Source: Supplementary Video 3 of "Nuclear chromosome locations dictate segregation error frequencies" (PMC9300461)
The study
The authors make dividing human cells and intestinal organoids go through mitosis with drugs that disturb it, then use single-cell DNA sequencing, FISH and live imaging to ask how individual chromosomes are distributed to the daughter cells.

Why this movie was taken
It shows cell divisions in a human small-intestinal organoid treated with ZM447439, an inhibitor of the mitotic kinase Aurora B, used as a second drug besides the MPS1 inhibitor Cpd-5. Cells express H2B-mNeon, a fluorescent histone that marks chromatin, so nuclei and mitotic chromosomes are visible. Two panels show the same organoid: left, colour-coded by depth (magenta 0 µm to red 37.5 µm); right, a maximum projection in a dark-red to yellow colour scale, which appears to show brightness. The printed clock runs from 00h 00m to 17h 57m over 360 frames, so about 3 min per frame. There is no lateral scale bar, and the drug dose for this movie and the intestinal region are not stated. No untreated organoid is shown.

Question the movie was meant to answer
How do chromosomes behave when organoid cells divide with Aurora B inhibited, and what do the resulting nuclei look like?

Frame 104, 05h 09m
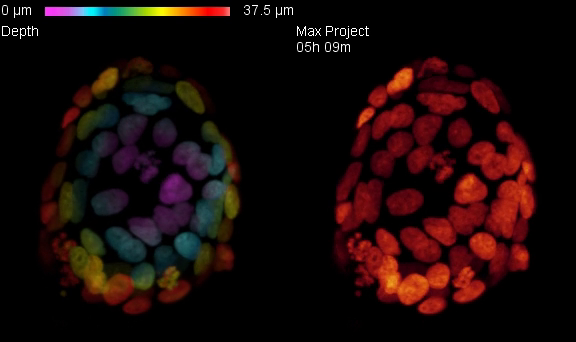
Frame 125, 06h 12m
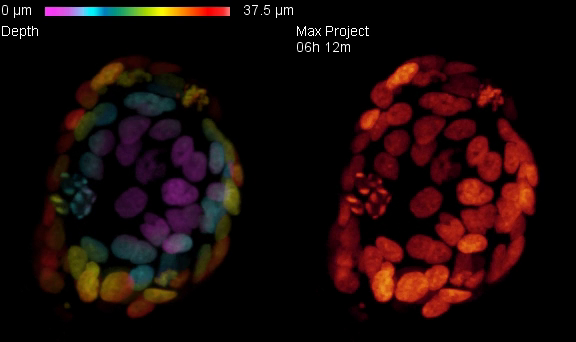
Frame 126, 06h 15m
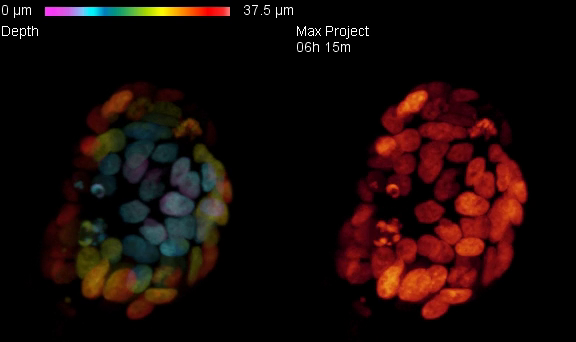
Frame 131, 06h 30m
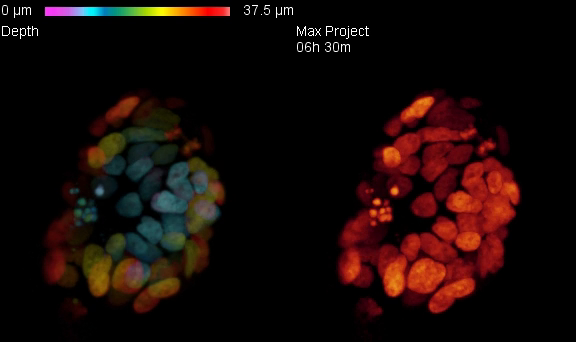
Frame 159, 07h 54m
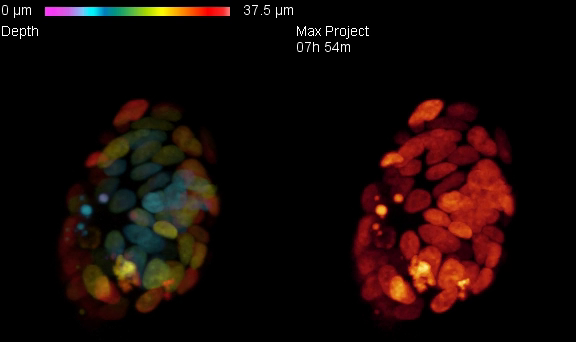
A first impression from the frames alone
The epithelial ball collapses within one 3-min interval, just after two wall cells fragment. Seen: after about six hours of slow widening, nuclei draw together by about 14% across and 8% along the ball between 06h 12m and 06h 15m. Near-face nuclei sink, then contraction tails off. Two left-flank nuclei began marginating and fragmenting about 15 min earlier, and their globules are displaced much more than neighbouring nuclei. Established: sealed epithelial cysts hold lumen pressure and can deflate when a junction opens. Inference: death of wall cells, possibly a large binucleate cell, may break the seal faster than neighbours can close it. That would link failed mitosis to barrier failure. The cause is not shown, and spontaneous rupture or outside handling is possible.

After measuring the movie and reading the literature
Gut organoid deflates minutes after wall cells die
One hollow ball of human gut cells that had been swelling for six hours suddenly shrank within three minutes, about a quarter of an hour after two neighbouring nuclei in its wall broke up; whether those deaths made a hole is untested, because no hole was seen and two other wall-cell deaths in the same movie caused no collapse.

What cannot be settled comes first. There is no dye, membrane, junction or death marker, no untreated organoid and only one event. The available test for a hole was negative or uninformative: intact nuclei either side of the debris came closer together, 84 to 63 pixels, and strain there was ordinary for the ball, though image registration was poor.

The collapse itself, 1 event in 359 frame steps, is real. The outline widened 20% over six hours, then lost 18.4% of its area in one three-minute interval, about fifty times ordinary frame-to-frame variation; the next largest drop is 4.0%. The same nuclei, mitosis and debris are present on both sides and the clock is continuous. The near face sank by at least 6 um while rim depth changed about 2 um, unlike a refocus. Shrinkage then slowed with a time constant near 23 minutes, and the ball later re-expanded. Loss of lumen fluid is the simplest reading, but it is inferred.

Two adjoining left-flank nuclei looked normal at frames 118-119, mottled at 120 and were in clumps by 123-125; the ball collapsed at 126. At that step the lower debris moved 20-24 pixels beyond what the general contraction predicts, against landmark scatter of 3-5, and drifted partly back within five frames. That fits a tear through dying cells, but loose debris could also be swept by flow.

Wall-cell death is clearly not sufficient. Of three death episodes recognised, only this one was followed by a collapse. After a right-flank death at 299 the ball grew 3.1%, with no one-frame drop over 0.2%; after a near-face death at 327 there was a 1.9% step and net growth of 3.8%. Windows of 18 minutes after three to six deaths would cover 5-10% of the movie, so coincidence remains open. Two abrupt expansions also show that the organoid can jump for unknown reasons. I put a breach at the dying cells at about one in two.

The link to failed mitosis is not supported: the dying nuclei are separate interphase nuclei from about the first frame and do not divide on film. Nothing attributes the collapse to Aurora B inhibition.

In the passages and figures examined the source paper uses this movie only for segregation errors. Sudden collapse after swelling is known in pancreas and bile-duct cancer organoids, with a rupture model. What remains new is one intestinal case at three-minute resolution with the preceding wall death visible: a lead, testable by aligning many collapses with deaths, with dye and junction markers.

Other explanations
1. Over-pressure rupture, elsewhere or coincidental with the death: about 0.25. For: organoids inflate and suddenly collapse with no death invoked (PMC7903752); no gap at the debris. Against: 6-frame windows after 3-6 deaths cover only 5-10% of the movie, so chance timing is possible but not likely; the window was chosen after seeing the event.
2. Site already stretched or leaking, strain killed the cells: about 0.1. Not testable; nuclei broke up while the outline was near its maximum.
3. Outside disturbance, matrix slip, temperature or medium change: about 0.1. For: two abrupt expansions, +4.2% per frame at 257-258 and +3.5% at 291, show that the organoid can jump for unknown reasons. Against: rim depth barely changes and the tail lasts over 20 min.
4. Splice, refocus or magnification change: below 0.02.
5. Active contraction of the epithelium: about 0.05; no actomyosin marker.

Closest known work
PMC7903752 (opened, passages) is nearest: mouse pancreas and human cholangiocarcinoma organoids inflate, suddenly collapse to about their initial size and expand again; the model has the shell rupture when neighbours are pulled too far apart. Same: swelling, sudden collapse, re-expansion. Differs: 30-min intervals, other tissues; passages read do not tie a rupture to identified dying wall cells. Left as new: one human small-intestinal case at 3-min steps with the preceding wall death visible.
PMC9388485 (opened, passages): mouse intestinal organoids; about 46% of progeny of failed cytokinesis extruded against about 5% of other cells. No collapse in the passages read.
PMC8664257 (not opened, abstract opening): Hydra spheroids inflate and deflate.
PMC9079111 (not opened, abstract): dye assay for organoid leakage after junction disruption or cell death.
PMC8860846 (not opened, abstract): extrusion normally keeps the barrier intact.
I did not find in the open searches a paper on intestinal inflation-collapse, though I recall such work; the search is not exhaustive.

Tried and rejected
Splice, focus and drift artefacts rejected. Opening between flanking nuclei: looked for, not found (84 to 63 px); local strain not unusual in the window; the single largest divergence in the ball does fall on the debris, but this is a maximum from a poorly registered flow, so not used. Nuclear-area test for magnification failed, no result. Other contractions as repeats: 9.9% over 212-222 beside two mitoses, no fragmenting wall cell recognised; 6% over 319-329 began before the near-face nucleus broke up at about 327, although a -1.9% step falls at that frame. No collapse and no new fragmenting wall nucleus recognised in sampled frames 232-292. Failed mitosis of the dying pair: none found. Automatic spots in a check include neighbouring nuclei; automatic matches in a check include errors at the upper left, replaced by hand landmarks in a check, which are my own placement.

